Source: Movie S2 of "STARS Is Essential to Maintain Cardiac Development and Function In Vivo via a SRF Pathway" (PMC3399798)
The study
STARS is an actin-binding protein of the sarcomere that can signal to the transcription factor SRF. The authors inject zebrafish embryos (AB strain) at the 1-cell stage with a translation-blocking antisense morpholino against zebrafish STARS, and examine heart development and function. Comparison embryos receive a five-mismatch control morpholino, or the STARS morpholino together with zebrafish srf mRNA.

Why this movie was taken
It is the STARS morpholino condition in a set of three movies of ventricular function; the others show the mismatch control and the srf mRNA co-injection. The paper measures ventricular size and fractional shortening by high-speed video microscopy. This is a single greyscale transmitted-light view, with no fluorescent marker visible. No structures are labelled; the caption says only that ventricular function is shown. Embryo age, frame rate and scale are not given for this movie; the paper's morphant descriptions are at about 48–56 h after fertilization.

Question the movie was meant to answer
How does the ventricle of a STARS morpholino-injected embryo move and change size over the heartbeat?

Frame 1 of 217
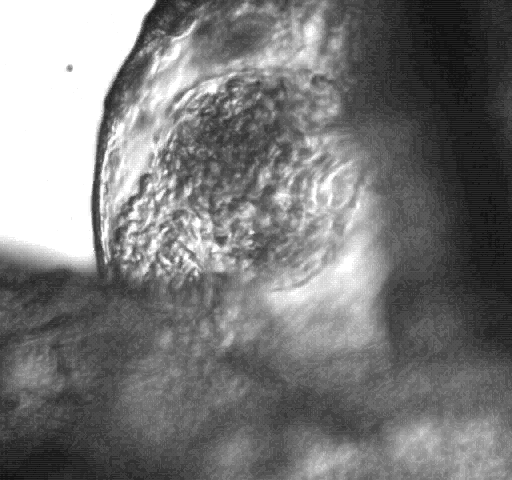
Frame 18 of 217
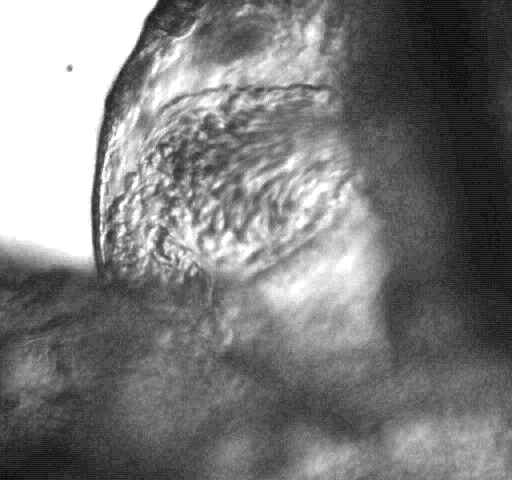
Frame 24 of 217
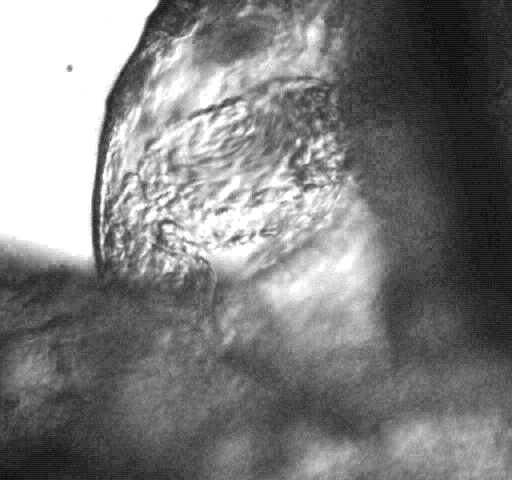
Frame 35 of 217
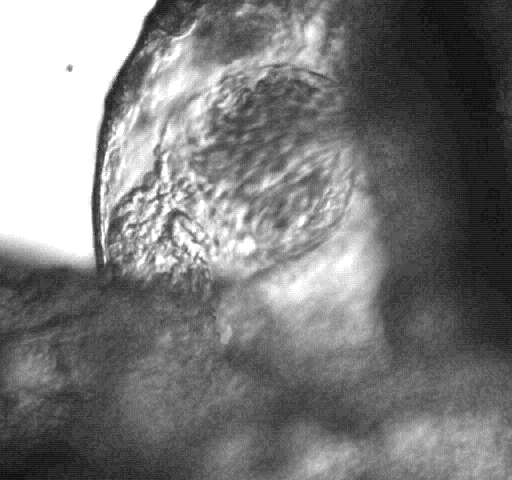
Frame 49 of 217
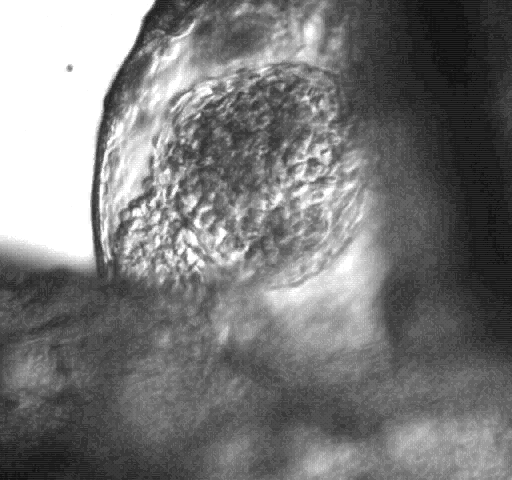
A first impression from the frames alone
The contraction runs from body side to ventral end, but most visible blood moves the opposite way. Seen: the body-side end pales and its head-side wall flattens first (frame 18), while the ventral blood is still packed. By frames 24-31 the ventral end has collapsed, and the body-side end is already bulging headward again, filled with dense blood. The order repeats at frames 68-81, 118-130 and 172-186. Inference: the end that contracts first may relax or stretch again while the ventral end is still shortening, so it takes back the blood. A contraction wave would then travel one way while much of the blood returns the other way. Known: embryonic hearts without mature valves can show reversing flow. The notes describe the order and the pocket separately, but not this opposition of wave and flow. It would lower forward output even if every cardiomyocyte shortens well, so wall motion could look adequate while pumping is poor.

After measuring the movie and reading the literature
Part of the atrial blood swings backward
In one zebrafish embryo treated to lower the muscle protein STARS, a large blood-filled chamber, most likely the swollen atrium, squeezes from its yolk-side end towards the ventricle in all four beats filmed, and while it does so a central stream of blood seems to swing back towards the yolk side.

The first reader proposed that the squeeze runs from the body side to the ventral end while most of the blood goes the other way. The second half had to be narrowed. A grid of 49 patches over four beats points toward the yolk side in only 86 of 196 cases as the squeeze starts and in 107-116 of 196 later. Blood volume could not be measured, and the grid mixes wall with blood. So 'most' is not supported.

What remains is a central stream. One patch in mid-chamber points backward in all four beats from frame 15 to 28, then reverses as the chamber refills. The refilling, which the eye can follow, is read correctly by the same method (44 of 196 backward). But the fast phase is streaked, correlations are near 0.4, the upper patch turns at frame 23, the inlet edge is weak, and lower patches point forward at the same time. Recirculation in a wide chamber is therefore not excluded.

The order of the walls is firmer. Movement starts at frame 11-13 near the yolk, 13-16 in the middle and 18-19 at the far end; mid-wall recovery at 25-26 precedes the far-end peak at 29-30 in the beats tracked cleanly, 3 of 4. Brightness shows the same order in 4 of 4, and the yolk end is dark with blood again while the far end is palest.

The anatomy changes the meaning. A small chamber lies against the head, joined by a folded junction. Its outer wall is half out at frame 17 and fully out at 21-25 in 4 of 4 beats, while the large chamber contracts. With the yolk on the right and the layout of Fig. 2B, the large chamber is most likely the dilated atrium and the body-side end its inlet. A wave from the venous end to the ventricle is then the normal one, and blood goes forward into the ventricle at the same time as the central stream seems to go back.

The cause is untested. Early inlet relaxation and a narrow outlet cannot be told apart here, and exit into the veins is hidden by yolk. The rescue movie is too sparsely sampled and the control has too little dense blood, so nothing can be said about STARS. The paper reports atrial dilation, weak contraction and pooling in the sinus venosus, but no flow direction in what I read. Reversing flow before valves form, at times in the atrium, is known. This is one embryo and a modest new case of a known kind; labelled red cells with calcium imaging in matched controls would settle it.

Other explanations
1. Recirculation inside a wide chamber, with no net backward flow. For: backward centre with forward-signed lower yolk-side patches at the same frames, and forward filling of the small chamber. Against: the yolk-end pocket darkens while the far half empties. About 30%; not excluded.
2. Dense pocket is only new venous blood or blood sliding into focus. For: the pocket's cells move away from the yolk from frame 26 (body patch -0.092). Against: the central signal starts at frame 15. About 20% as sole source.
3. Wall tissue dragged through the patches. For: moving walls fill part of the grid; texture at 26-28 is partly wall. Against: streaked cells in the centre at 15-18. About 15%.
4. Backflow through the AV canal. Against: the small chamber expands at frames 14-24, 4 of 4 beats. About 10%.
5. Large chamber is the ventricle, as the caption suggests. Against: second, alternating chamber on the head side; Fig. 2B layout. About 8%.
6. Pocket is a separate sinus venosus. Its upper wall looks continuous with the chamber, but the right edge is lost in dark yolk. About 15%; not excluded.

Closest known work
Nearest, opened: PMC2773122 (passages): zebrafish before valves have reversing flow, strongest at the AV canal on days 2-3 and 'at times visible in the atrium and ventricle'. Same: reversing blood in a young heart, atrium included. Different: there it is measured by AV-canal direction over the cycle. Left as new: its timing against a wall wave in one dilated STARS-morphant atrium.
PMC3473062 (passages): contraction starts at the venous pole and passes through the atrium to the ventricle. Same wave; no flow reversal in what I read.
PMC3936829 (passages): cold-exposed medaka with back-and-forth flow, edema and pooled blood cells. Same picture; other cause and species.
PMC8284633 (passages): wall and blood motion in normal zebrafish at 3-5 days; no atrial-inlet backflow in the passages read.
PMC5532247 (not opened, listing): valveless pumping in embryonic heart tubes.

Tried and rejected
Edge-finding wall tracer on still frames: erratic, dropped. Several M-mode paths jumped (U1, U4, L1, single beats elsewhere) and were not used. Short-range velocimetry could not follow fast streaks and showed mixed or forward-pointing arrows in the lower half at frames 14-22. First axial correlation gave low values (0.1-0.5) and some contrary peaks at the body patch, e.g. frames 19-21. Whole-chamber grid did not support 'most blood'. S3 velocimetry was mixed and not used as evidence of absence. Small-chamber brightness was too flat (139-152) for phase, so its wall was tracked instead.

